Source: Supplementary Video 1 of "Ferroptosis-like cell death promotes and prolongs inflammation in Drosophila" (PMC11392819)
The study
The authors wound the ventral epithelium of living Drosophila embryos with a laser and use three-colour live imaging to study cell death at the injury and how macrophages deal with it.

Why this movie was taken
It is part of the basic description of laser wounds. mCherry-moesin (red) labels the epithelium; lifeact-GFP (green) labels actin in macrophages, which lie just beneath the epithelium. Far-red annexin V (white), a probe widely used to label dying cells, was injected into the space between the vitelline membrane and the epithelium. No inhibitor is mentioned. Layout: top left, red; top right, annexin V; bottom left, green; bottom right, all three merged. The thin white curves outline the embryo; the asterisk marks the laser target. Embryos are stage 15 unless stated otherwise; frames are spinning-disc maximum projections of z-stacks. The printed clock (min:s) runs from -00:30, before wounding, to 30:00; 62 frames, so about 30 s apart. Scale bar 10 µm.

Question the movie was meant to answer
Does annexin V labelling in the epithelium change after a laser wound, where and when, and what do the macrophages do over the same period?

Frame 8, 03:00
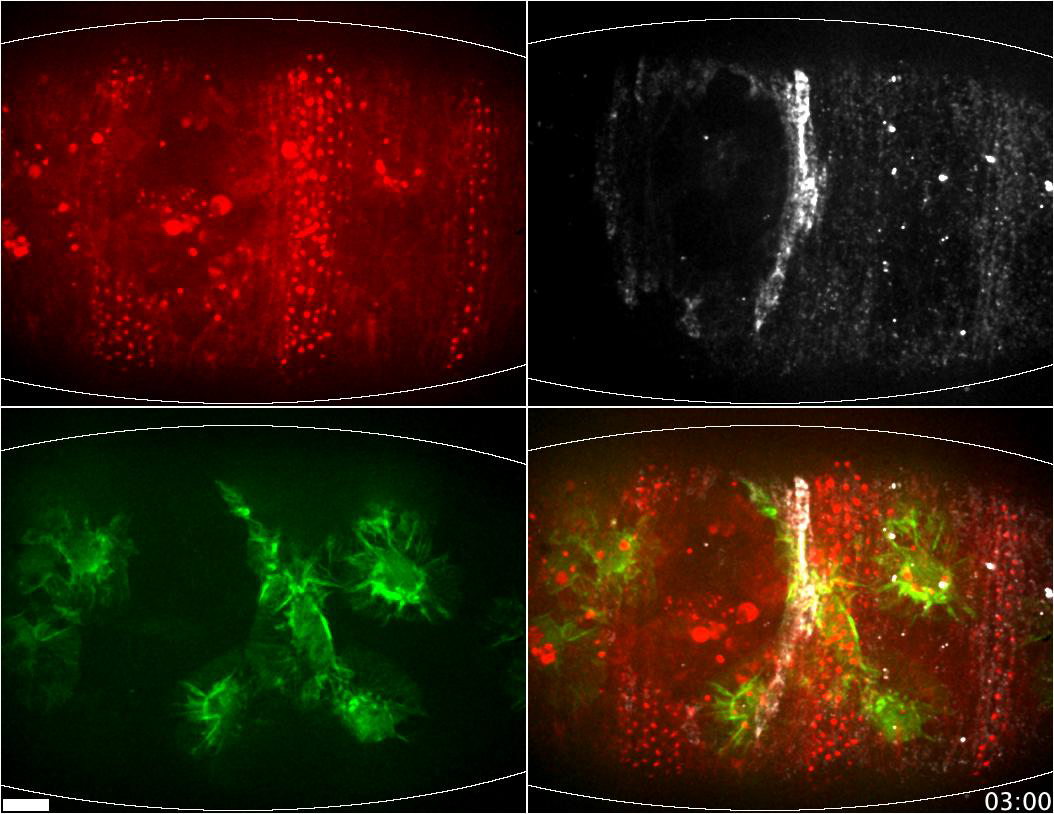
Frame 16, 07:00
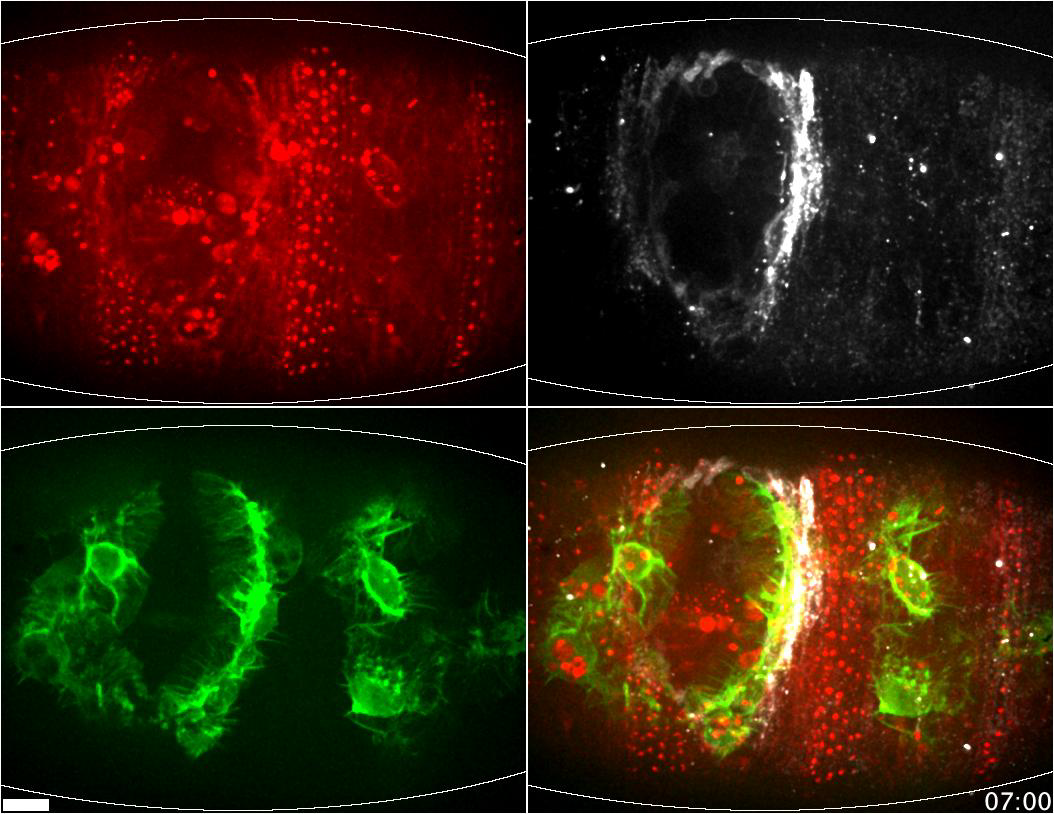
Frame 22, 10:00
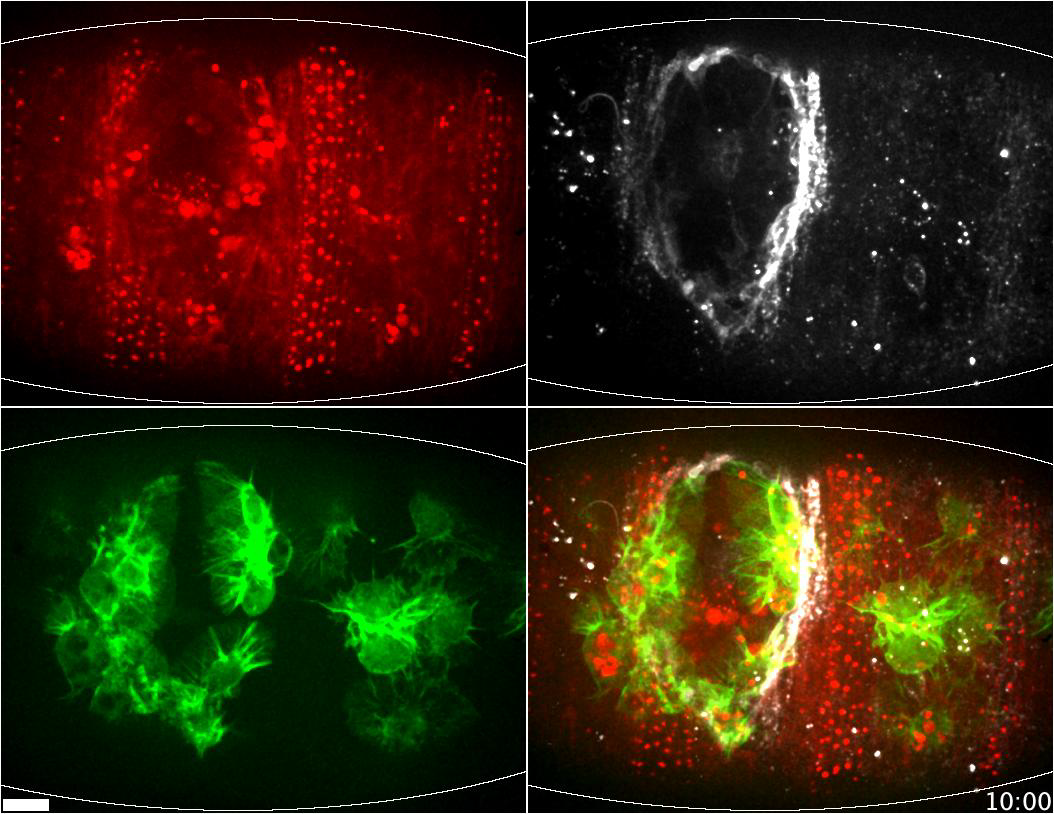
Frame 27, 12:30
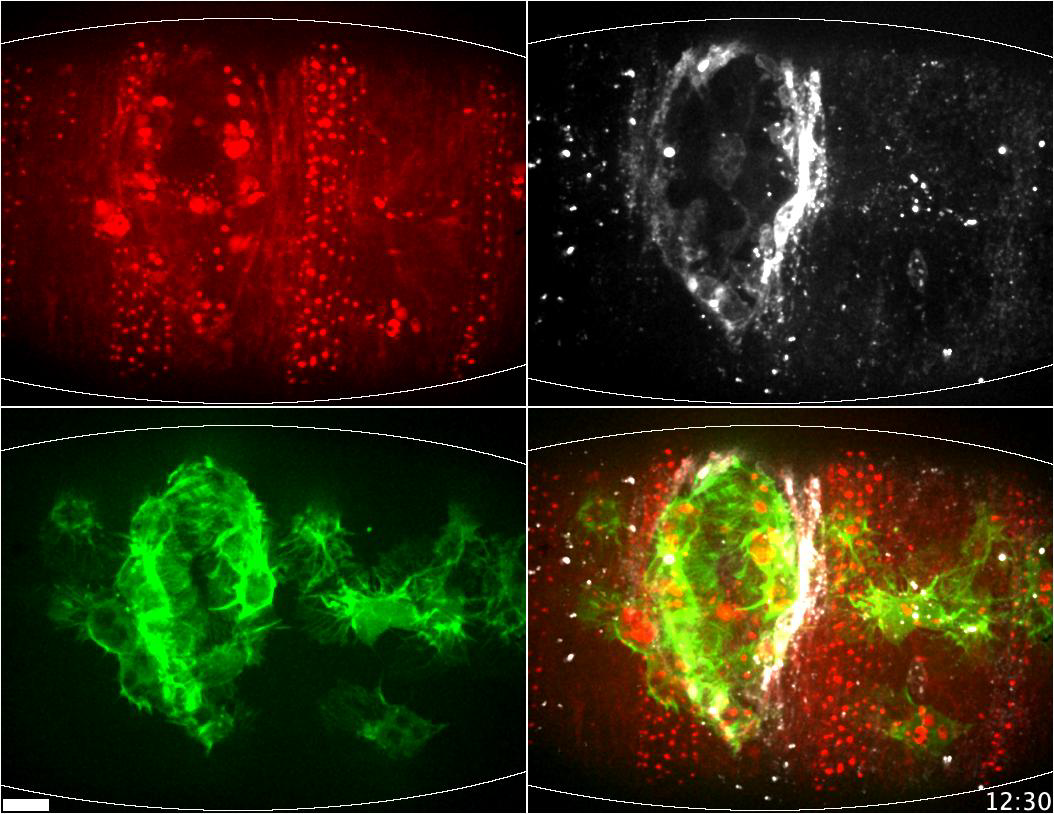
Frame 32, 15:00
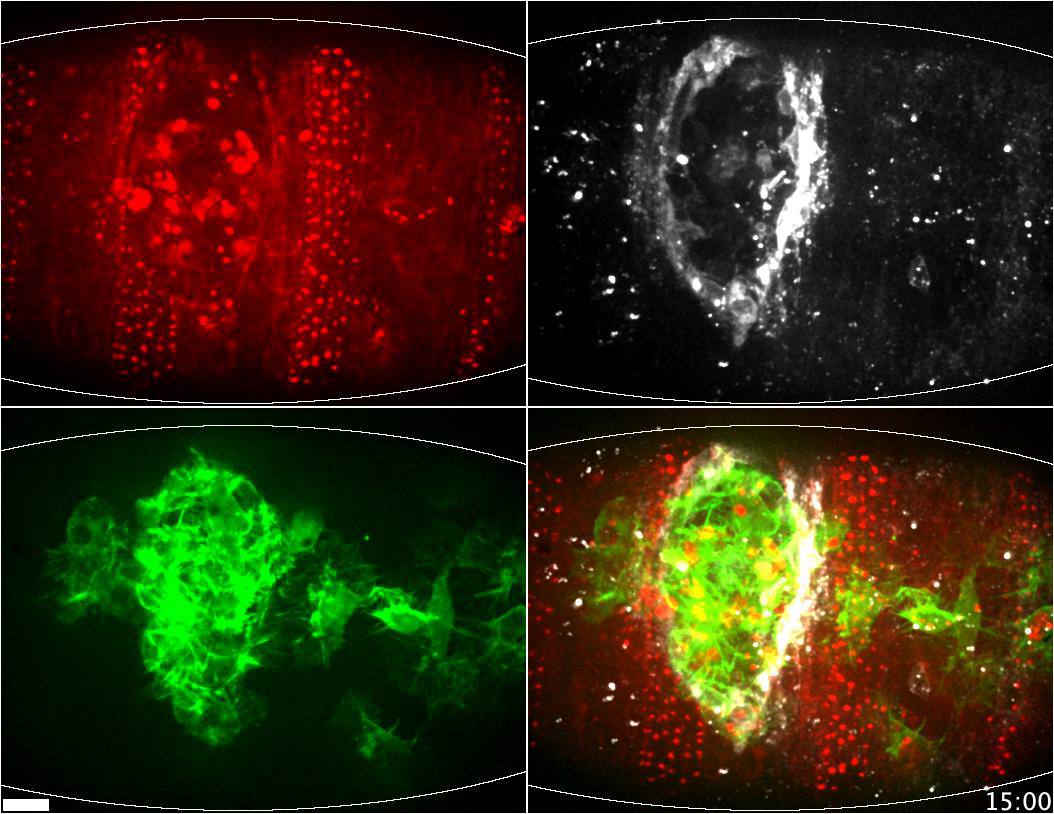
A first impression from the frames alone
Annexin V marks a rim of damaged cells around a nearly unlabelled centre and persists under prolonged macrophage contact. Frames: label appears at the margin by 00:30, rings the wound by 07:00 and remains bright at 30:00. Macrophages overlap it for over 20 minutes and no labelled vesicle can be followed inward. Knowledge: embryonic macrophages normally engulf apoptotic corpses quickly, and annexin V reports either lipid exposure or membrane rupture. Inference: the rim may die in a different way from the ablated core, and its corpses may be hard to recognise, hard to detach, or too large to engulf. They could also keep macrophages at the wound.

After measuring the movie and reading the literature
Dying wound-edge ring resists macrophages; source paper's result
After a laser wound in a fly embryo, annexin V lights up a ring of damaged cells around a much dimmer centre, and the ring stays bright under a crowd of macrophages while only small pieces come away, which the source paper already reports.

What is untested comes first. This movie has no membrane-impermeant dye, caspase reporter, lipid probe or z-information, so it cannot show how the marginal cells die or whether any labelled piece is inside a macrophage. And a published test limits the strong reading: ferrostatin-1 abolishes annexin V at the wound edge yet leaves SYTOX uptake unchanged, over the wound and in 24 individual edge cells. Lipid peroxidation therefore accounts for the annexin V state of the rim; it is not shown to be what kills it.

What is seen: in this one embryo the rim exceeds the core at least threefold in 60 of 60 post-wound frames, and on all four sides (above 1.5-fold) in 54 of 60. Two of two other annexin V laser-wound movies show the same arrangement. The core is dim rather than blank, and in the SYTOX movie its nuclei are strongly stained, so it is dead but poorly marked. The right-first onset is not safe as biology: dye was already on that side before wounding, and the left rim stays weak until late. The brightest rim saturates.

Macrophages overlap at least 80% of the rim from 06:30 and more than 95% from about 14:30. The rim remains at 30:00, ballooning outward.

The first reader's 'no vesicle inward' fails. From frame 28 irregular pieces and puncta leave the inner right rim; puncta well inside the ring rise from 2-5 to 21-37. Their overlap with macrophages carries no weight, because the interior is then wholly green. In the longer movie large labelled bodies remain at 90 min, although the bright area shrinks.

The source paper cites this video for the ring and reports the core/rim difference, absence of caspase activation, rapid engagement, rare whole-corpse uptake and accumulating small debris. Of the reader's suggestions, 'a different state from the core' and 'too large to engulf' are supported by that paper; 'hard to recognise' fits poorly with Draper-dependent chemotaxis to single UV corpses; 'hard to detach' is open, and a persistent tether after engulfment is documented for UV corpses; 'keeps macrophages at the wound' is untested, since ferrostatin-1 mainly delays early arrival. In culture, ferroptotic cells can be engulfed. The finding is real in its main part, and already published.

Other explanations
1. Probe access. Annexin V was uneven before wounding. FOR: left/right asymmetry follows it, and the left quadrant is at or below twice the core until about frame 35. AGAINST: ring with dimmer core in 3 of 3 embryos; Fer-1 abolishes edge labelling. Explains the asymmetry; 0.1 as main cause of the ring.
2. Membrane rupture with passive dye entry, no special death programme. FOR: SYTOX uptake unchanged by Fer-1. AGAINST: then annexin V should not vanish under Fer-1 while SYTOX persists, but it does. 0.15.
3. Apoptotic rim. AGAINST: no cleaved DCP-1, mutants unaffected. 0.02.
4. Reversible lipid exposure in living cells. AGAINST: double-labelled with SYTOX and ballooning. 0.05; not testable in this movie.
5. Core dim because ablation destroyed its membrane. Not tested here or in anything I read; 0.5 as contributor.
6. Ordinary but slow engulfment at 30 min. FOR: bright area falls between 44 and 90 min in MOESM10, bleaching not excluded. AGAINST: whole-corpse uptake rare at 1 h, against about 15 min for developmental apoptosis. 0.15.
7. Persisting tether 'scar' left after engulfment. 0.15 as contributor.
8. Corpses hard to recognise (the first reader's option). AGAINST: macrophages chemotax to single UV corpses by Draper and reach them within 10 min. 0.1.
9. Rim retains macrophages. Not tested: Fer-1 delays early arrival and lowers directionality, and recruitment curves lie close at 60 min.

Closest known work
Nearest, opened: PMC11392819 (source). Same ring, core, stalled clearance, fragments and mechanism. What is left as new: nothing of substance; only the measured dye-gradient caveat and the puncta count in this one movie.
PMC7262594 (opened at passages): same lab; annexin V-labelled developmental corpses cleared efficiently, and debris engulfed at laser wounds; no annexin rim/core distinction in the passages read.
PMC8185102 (opened at passages): ferroptotic mammalian cells are engulfed through oxidised PE and TLR2 in culture, annexin V rising only with PI; differs by finding uptake, and runs against a general claim that ferroptotic cells resist engulfment.
Not opened, openings only: PMC9237053 (ferroptotic cancer cells and dendritic cells); PMC4503800 and PMC4912690 (Draper wound recruitment; corpse priming).

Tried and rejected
Fixed rectangles: the shrinking left rim enters the core box (reaches 77); replaced by contour masks. Right-first onset as biology: follows the dye gradient. 'All inner puncta lie on macrophages' as evidence of uptake: rejected, chance overlap is 98-100%. MOESM10 puncta counts: go the wrong way (265 before wounding to 91 at the end), because pre-wound puncta dominate; neither for nor against. MOESM5 SYTOX counts: nuclei merge. MOESM5 frames 46 and 62: contour lost. Late rim intensity as kinetics: saturated. My earlier reading of Fer-1 as evidence that lipid peroxidation kills the rim cells: withdrawn after Extended Data 4j.

